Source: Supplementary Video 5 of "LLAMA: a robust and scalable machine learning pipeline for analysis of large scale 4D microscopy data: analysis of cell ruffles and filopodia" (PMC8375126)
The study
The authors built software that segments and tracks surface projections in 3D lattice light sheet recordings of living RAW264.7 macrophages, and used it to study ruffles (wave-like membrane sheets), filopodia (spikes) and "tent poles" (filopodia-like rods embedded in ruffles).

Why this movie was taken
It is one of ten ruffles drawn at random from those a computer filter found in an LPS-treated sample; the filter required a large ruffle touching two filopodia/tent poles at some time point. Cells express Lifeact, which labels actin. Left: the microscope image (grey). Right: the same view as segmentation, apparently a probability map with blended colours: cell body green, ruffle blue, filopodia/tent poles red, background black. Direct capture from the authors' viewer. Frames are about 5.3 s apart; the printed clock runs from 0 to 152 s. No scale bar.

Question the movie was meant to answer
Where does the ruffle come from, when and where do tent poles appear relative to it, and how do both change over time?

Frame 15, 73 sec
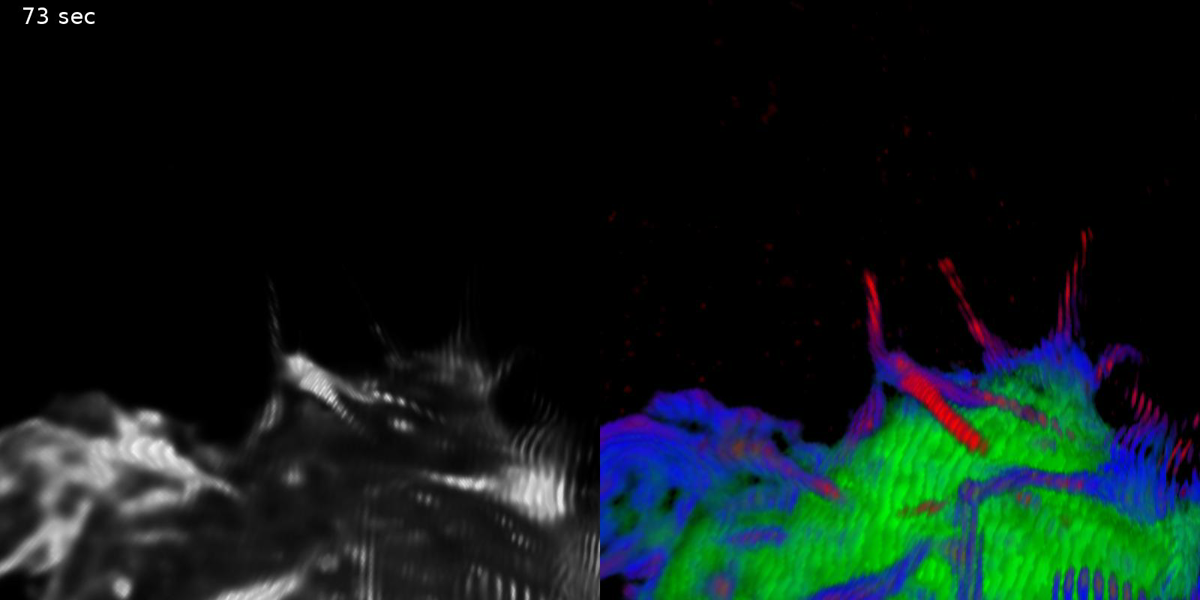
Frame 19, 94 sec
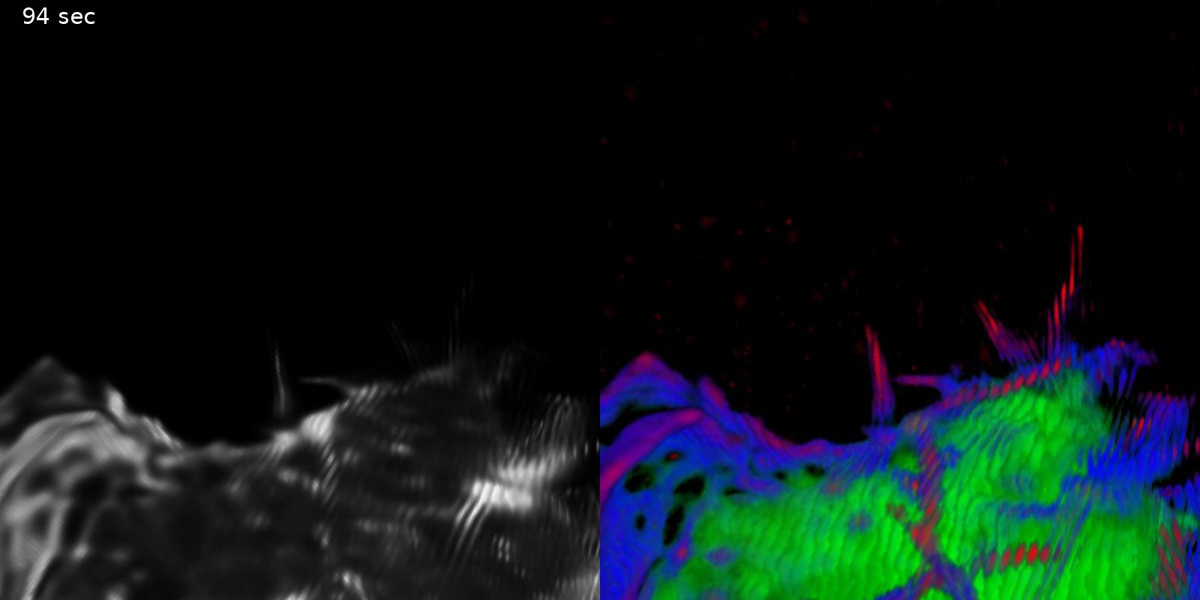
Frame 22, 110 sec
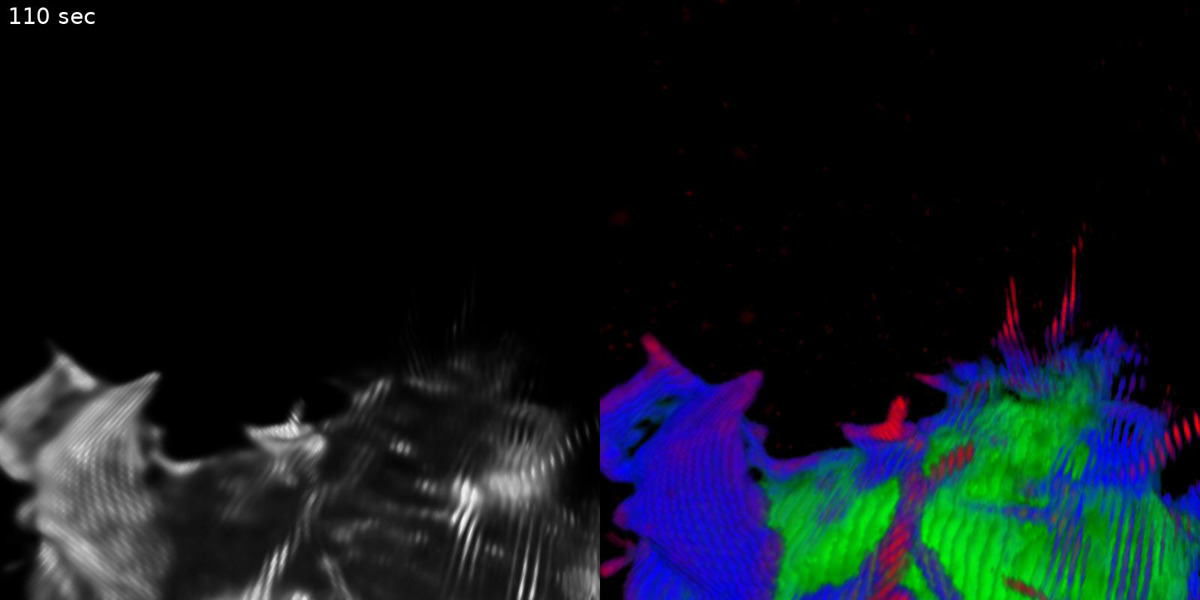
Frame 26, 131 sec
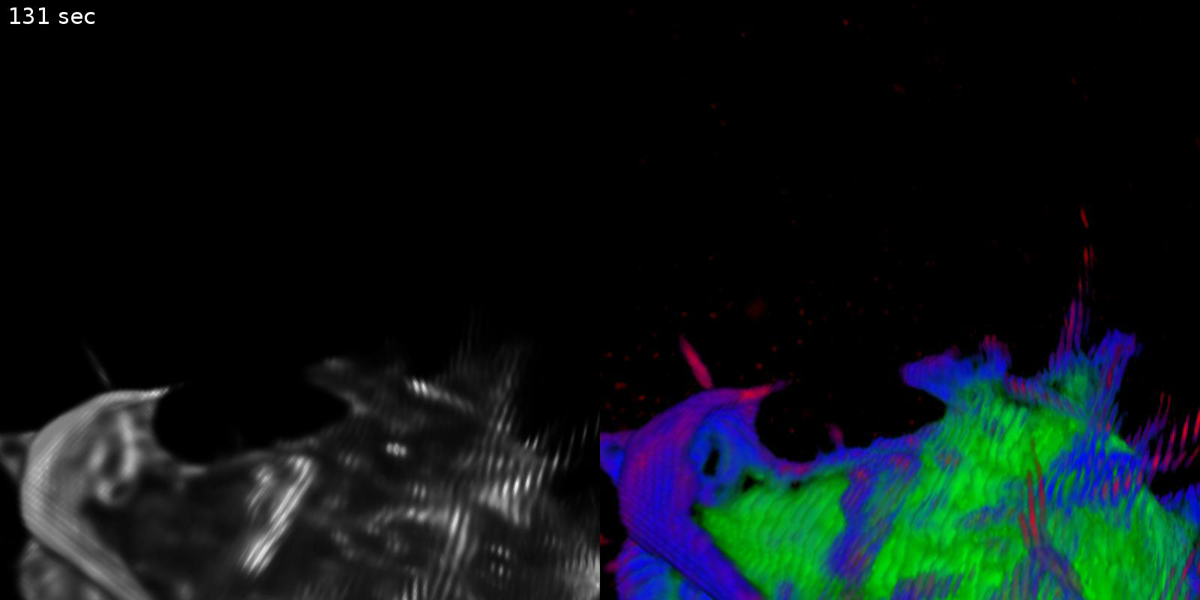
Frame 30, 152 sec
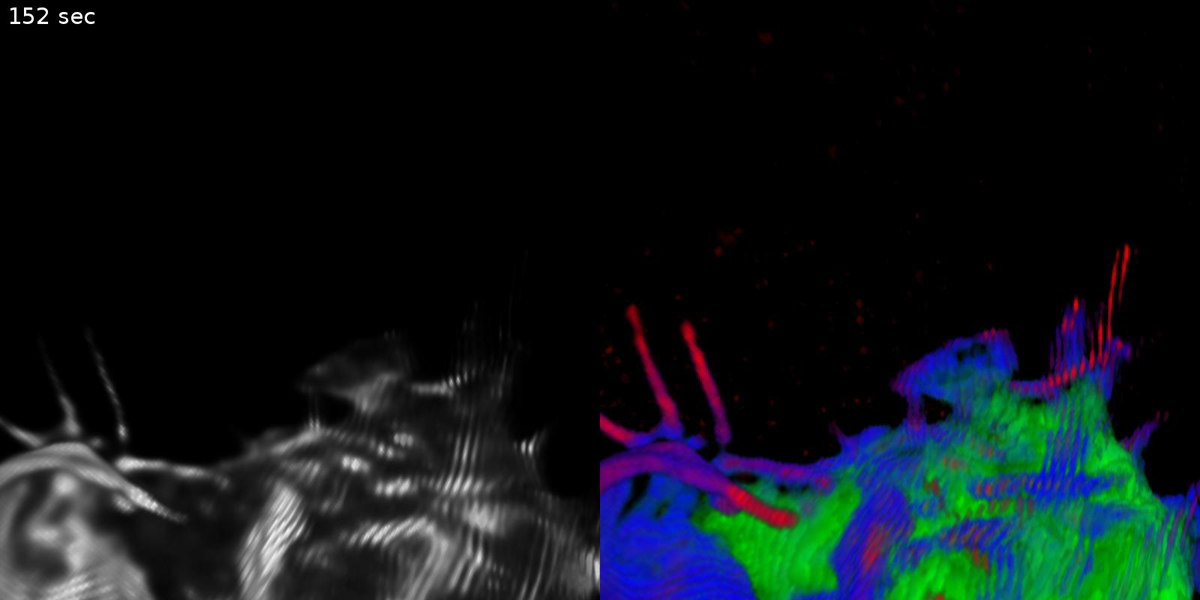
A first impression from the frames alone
A leftover strand of the collapsing ruffle may become a free spike and then seed a new ruffle. Seen in frames: at 89 s a thin strand joins the outward pole's shaft to the upright spike; at 94 s one end is free, leaving a spike lying nearly parallel to the margin. A web then appears at its base (99 s) and widens while the tip stays almost still, until the spike is the corner of a sheet (131 s) that stands on narrow supports with openings beneath (152 s). The notes treat strand, spike and web in separate places. Inference: joined together they suggest a lineage, with one ruffle's remnant templating the next at the same site, so ruffling would have structural memory. The first ruffle's own unseen origin might be similar.

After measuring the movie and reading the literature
A collapsing ruffle's leftover strand borders a new sheet
In one event in one movie, a thin strand of a collapsing membrane wave on a macrophage seems to have let go at one end, stood as a short shrinking spike, and then lain along the lower edge of a small new sheet; whether the spike caused the sheet is untested.

The first reader linked a strand left by a collapsing ruffle, a free spike and a new membrane sheet. The tests that would decide this, 3D identity, 3D attachment and a comparison with random margin sites, cannot be run on a projected video. The check that could be run came out against it: 0 of 3 other event movies repeat the sequence, and in 2 of those 3 poles outlive their veil without visibly starting another sheet. What follows is one event.

Seen: as the first ruffle folds down at 78-84 s, a ribbon joins the upright pole's base to the margin, with a hole under it at 78 s. At 89 s a strand about 7 pixels thick spans the gap. One frame later it has nearly the same height and root, but its left end is free. I take this to be one structure letting go at one end, about 80% likely; a 5 s gap and a crossing pole leave doubt.

The tip does not stay still, as was claimed. It withdraws about 22 pixels between 94 and 115 s and dims; only then does the sheet's corner move out to the old position. Meanwhile a ridge rises beside the root from about 99 s, with faint bumps there earlier. At 115-120 s a second edge lies 15-20 pixels above the spike's root, with a dim valley between; they meet at one corner by 126-131 s. The other corner comes from a separate column first seen at 115 s. Of four spikes in view, one borders the new sheet (by eye).

Untested: whether the spike caused the sheet. A veil may have grown along the retracting spike, or an already active margin may have raised a ruffle that absorbed or merely overlapped it. The shrinking spike, early bumps and separate upper edge speak against seeding; the shared corner favours physical joining. Structural memory is not supported.

The paper uses this movie for a de novo dorsal ruffle with late tent poles, and reports that 4 of 10 sampled ruffles grew from part of an existing ruffle. The second sheet is not mentioned in the passages read; Figs 1, 2, 3 and 5 do not show it, and Fig. 4 was not opened. A review describes tent poles extending at hotspots and then starting a veil, so spike-then-veil is established. Ruffles also arise without a template. What remains new is a possible free-spike stage between two ruffles, seen once.

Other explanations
1. Sheet rises from an active margin independently and then incorporates the spike, ~50%. For: bumps from f16 and ridge by f20; upper edge 15-20 px above the spike; spike shrinks while the ridge grows; other corner comes from a new column at f23. Against: shared corner from f25. It is compatible with physical recycling and denies only seeding.
2. Sheet lies behind or in front of the spike and overlaps only in projection, ~30%. For: two edges with an intensity valley at f24. Against: segmentation fills between them and they meet at one corner. Not decidable without 3D.
3. Strand at 89 s and spike at 94 s are different objects, ~20%. For: 5 s gap, crossing pole at f18. Against: nearly the same height, thickness and root.
4. Rendering or segmentation artefact, <5%: both panels show it over many frames.
5. Structural memory, ~5%: one event, no random-site comparison, 0 of 3 other movies repeat it, and poles that outlive veils in 2 of 3 do not visibly start a sheet.

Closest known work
NEAREST OPENED: PMC8375126 itself: 4 of 10 ruffles come from part of an existing ruffle. What is left as new: the free-spike intermediate between an old ruffle and a new one, seen once.
PMC11507850 (review, opened at passages): in LPS-treated RAW264.7 cells tent poles extend at 'hotspots' and then initiate a veil; linear ruffles cycle through formation and disassembly. Same: spike before veil, favoured sites. Differs: spike not traced to an earlier ruffle.
PMC8355319 (opened at passages): about 88% of quantified macropinosomes formed by ruffle collisions, in contrast to the spike-and-veil model; no remnant seeding in passages read.
PMC8042924 (opened at passages): Rac1 activation makes ruffles with no template, so a spike is not required.
PMC4167701 (opened at passages): lamellipodia advance along filopodia and overrun them, in substrate-bound fibroblasts.
PMC4289068 (search abstract only, not opened): periodic circular dorsal ruffles as an active medium, a non-structural route to recurrence.
Condon 2018, the original tent pole paper: not read (guessed id not in the collection); known only through the papers above.

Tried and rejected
Tip tracking at several thresholds: higher grey thresholds lose the dim spike at f20-22 (area 7 and 0 px at f21-22), so segmentation and the low grey threshold were used. Before f19 the tip measure hits the box edge because the strand is still attached; at f27-30 it also picks up a lower corner, so neither was used for tip stillness. The fixed-region area includes cell body and passing poles, so only its trend is used. Repeated frames rejected. MOESM3 and MOESM4 gave only demonstrations in sampled frames. Searches on remnants seeding ruffles found no direct match. Not done: fate count of all spikes, random-site comparison, 3D check.

